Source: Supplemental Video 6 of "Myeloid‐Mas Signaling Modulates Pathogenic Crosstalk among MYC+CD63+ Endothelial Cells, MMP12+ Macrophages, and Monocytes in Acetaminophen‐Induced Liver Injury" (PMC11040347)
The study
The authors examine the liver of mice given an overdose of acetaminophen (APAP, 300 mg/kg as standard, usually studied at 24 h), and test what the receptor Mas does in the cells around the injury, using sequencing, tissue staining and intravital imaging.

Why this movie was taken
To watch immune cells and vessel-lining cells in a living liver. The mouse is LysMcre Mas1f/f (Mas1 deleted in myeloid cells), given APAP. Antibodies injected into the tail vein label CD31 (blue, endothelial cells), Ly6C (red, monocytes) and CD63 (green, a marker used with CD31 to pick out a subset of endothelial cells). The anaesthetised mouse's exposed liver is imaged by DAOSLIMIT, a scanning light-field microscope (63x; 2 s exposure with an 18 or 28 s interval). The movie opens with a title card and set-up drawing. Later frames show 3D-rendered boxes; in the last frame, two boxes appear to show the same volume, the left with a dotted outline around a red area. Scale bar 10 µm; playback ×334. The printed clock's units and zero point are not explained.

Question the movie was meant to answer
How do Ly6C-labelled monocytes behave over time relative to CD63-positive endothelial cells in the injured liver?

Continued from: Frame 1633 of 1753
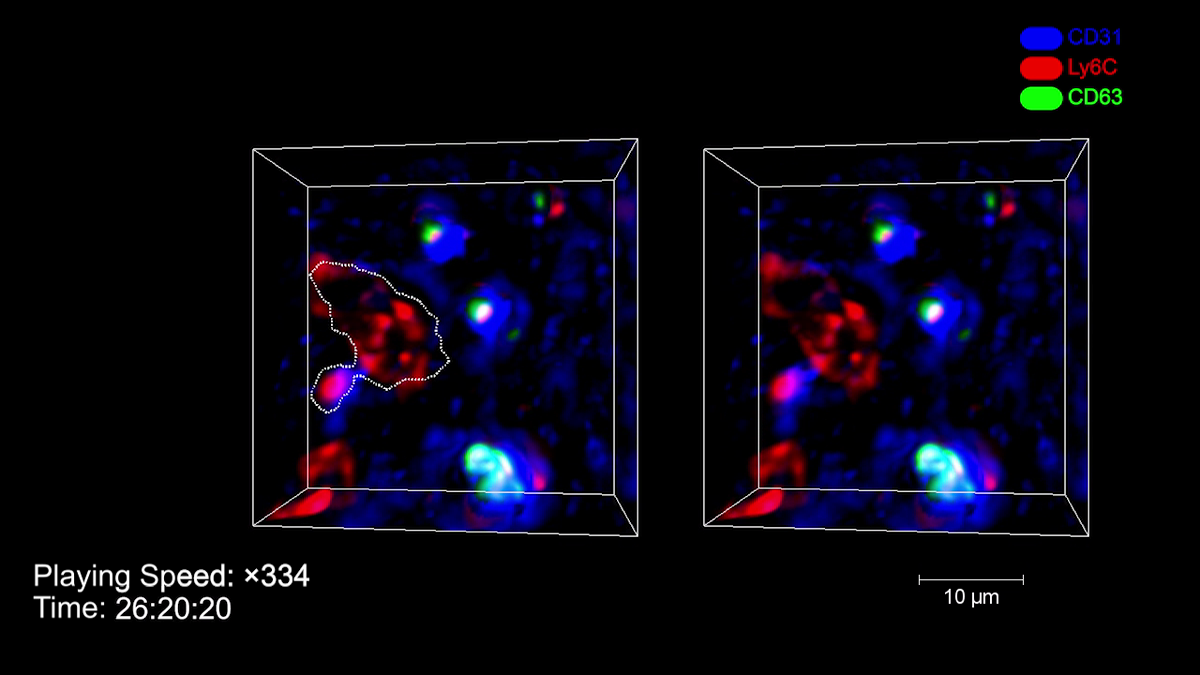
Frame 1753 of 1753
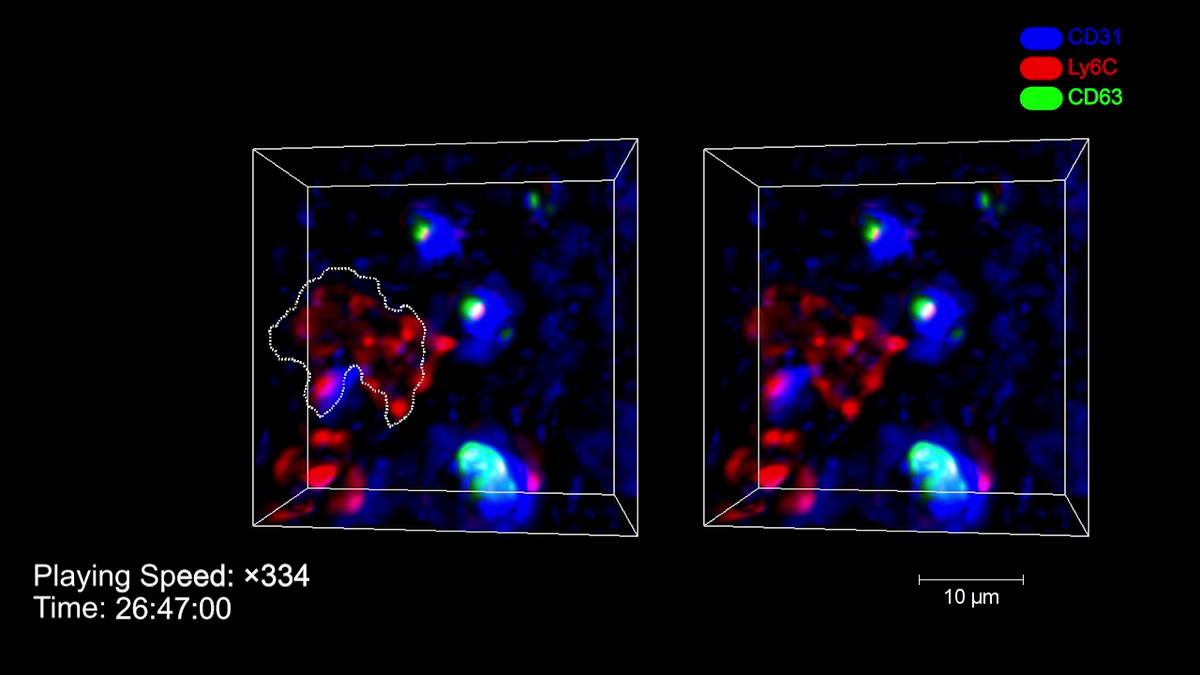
The monocyte keeps swinging through the same small neighbourhood to the end, without settling on any CD63-positive site. By 26:25 it has moved down against the lower Ly6C-positive mass, and at 26:27 to 26:29 it stretches alongside the largest site, about 2 to 3 µm away. It lies about 9 µm higher by 26:33, is down again at 26:42 and finishes spread beside the small patch. From about 26:44 its edge is again at the middle site's margin; in the last frame a pointed Ly6C tip reaches it, though the tip lies outside the authors' outline. Probably actin-driven protrusions meet only short-lived adhesions.

Ly6C on the patch still tends to alternate with Ly6C at the far edge, which fits a shift in depth or tilt shared across the field. The cell's swings follow that pattern only weakly, and they do not match the movements of the first region's monocyte at the same clock times, so shared tissue motion is a poor explanation; mistaken identity while the cells merge remains possible.

Across both regions, Mas-deficient monocytes linger locally, but one stayed beside a CD63 site for about 90 minutes and this one made visits of minutes. Without Mas-intact cells, neither behaviour can be assigned to Mas loss.

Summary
In the APAP-injured liver, leukocytes can stop on sinusoid walls, probably through integrins binding endothelial ligands, and reshape as actin pushes and myosin contracts. Two probable Mas-deficient monocytes did so within small neighbourhoods while the CD63 sites stayed in place. The clock reads as hours after APAP: companion movies plot the same clock in hours from 24.

In the first region, the monocyte began against a large CD63 site, left it within about 8 minutes, and for some minutes appeared as two bodies. From about 24:26 its flank stayed on a smaller CD63 spot, and from about 24:53 it also touched, or lay within about 1.5 µm of, the large site for about 90 minutes. It thinned to a tether at 26:30 and was free of the smaller spot by 26:34, after about two hours, carrying neither site away. The wider view that follows shows the opening moment again, not a return.

In the second region, another monocyte started about 5 µm from the nearest larger site and 7 µm from the middle one. It reached the middle site's margin at about 24:21–24:25, 25:04–25:06, 25:17–25:25, 25:34–25:36, 26:03–26:06 and from 26:44. It reached the largest site's margin briefly at 24:32 and came within about 1 µm at 25:09–25:12, moving around a small CD31 patch between visits.

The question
Partly answered. Monocytes move actively beside CD63-positive sites and make two kinds of contact: a stay of about 90 minutes (frames 382–808, with frame 581 mid-hold) and repeated visits of up to about 8 minutes (frames 1096–1753). CD63 is therefore compatible with retention but does not guarantee it.

The movie does not show that CD63-positive endothelium attracts or holds monocytes. The sites are much smaller than whole endothelial cells and some could be platelets; contact in depth is uncertain, and the authors' outline sometimes switches between bodies or merges cells. Ly6C on some small fixed sites switches on and off in step across both regions, which points to a shared change in depth or imaging, so Ly6C on a site is not proof of contact. Only two cells were followed closely, with no matched CD63-negative endothelium and no Mas-intact mouse, so an effect of Mas cannot be judged. In a companion movie, a labelled myeloid cell in a reporter mouse whose label names no Mas1 deletion also stayed within about 10 µm of a CD63 site for more than 90 minutes, so lingering need not require Mas loss.

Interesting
1. Diffuse CD31 signal rises across the second region between 24:00:20 and 26:47, around the CD63 sites and three- to fourfold in areas without them; it does not rise consistently in the first region. It is therefore not evidence of change at the sites themselves. Antibody build-up or leak, a depth shift or display settings could do it. Raw intensities with a vascular leak tracer and a platelet marker such as CD41 would separate these.

2. Ly6C on both followed monocytes falls by about 30% within the first 35 to 50 minutes and then levels off, with large fluctuations. The cells may be internalising or shedding antibody-bound Ly6C; bleaching or depth could contribute, and maturation so quickly seems less likely. Confidence is moderate. A genetic monocyte reporter imaged alongside Ly6C would separate label loss from cell change.

3. A small fixed spot may act as a foothold. In the first region the cell's outline covered the smaller CD63 spot about 79% of the time, more than nearly all other points equally far from its average position, although the spot's own Ly6C may inflate this. The large site, averaged over the whole period, was not favoured over such points, and neither were the CD63 sites nor the CD31 patch in the second region. This is suggestive, from two cells. Blocking P-selectin, ICAM-1 or VCAM-1 during imaging, with the same comparison, would test it.

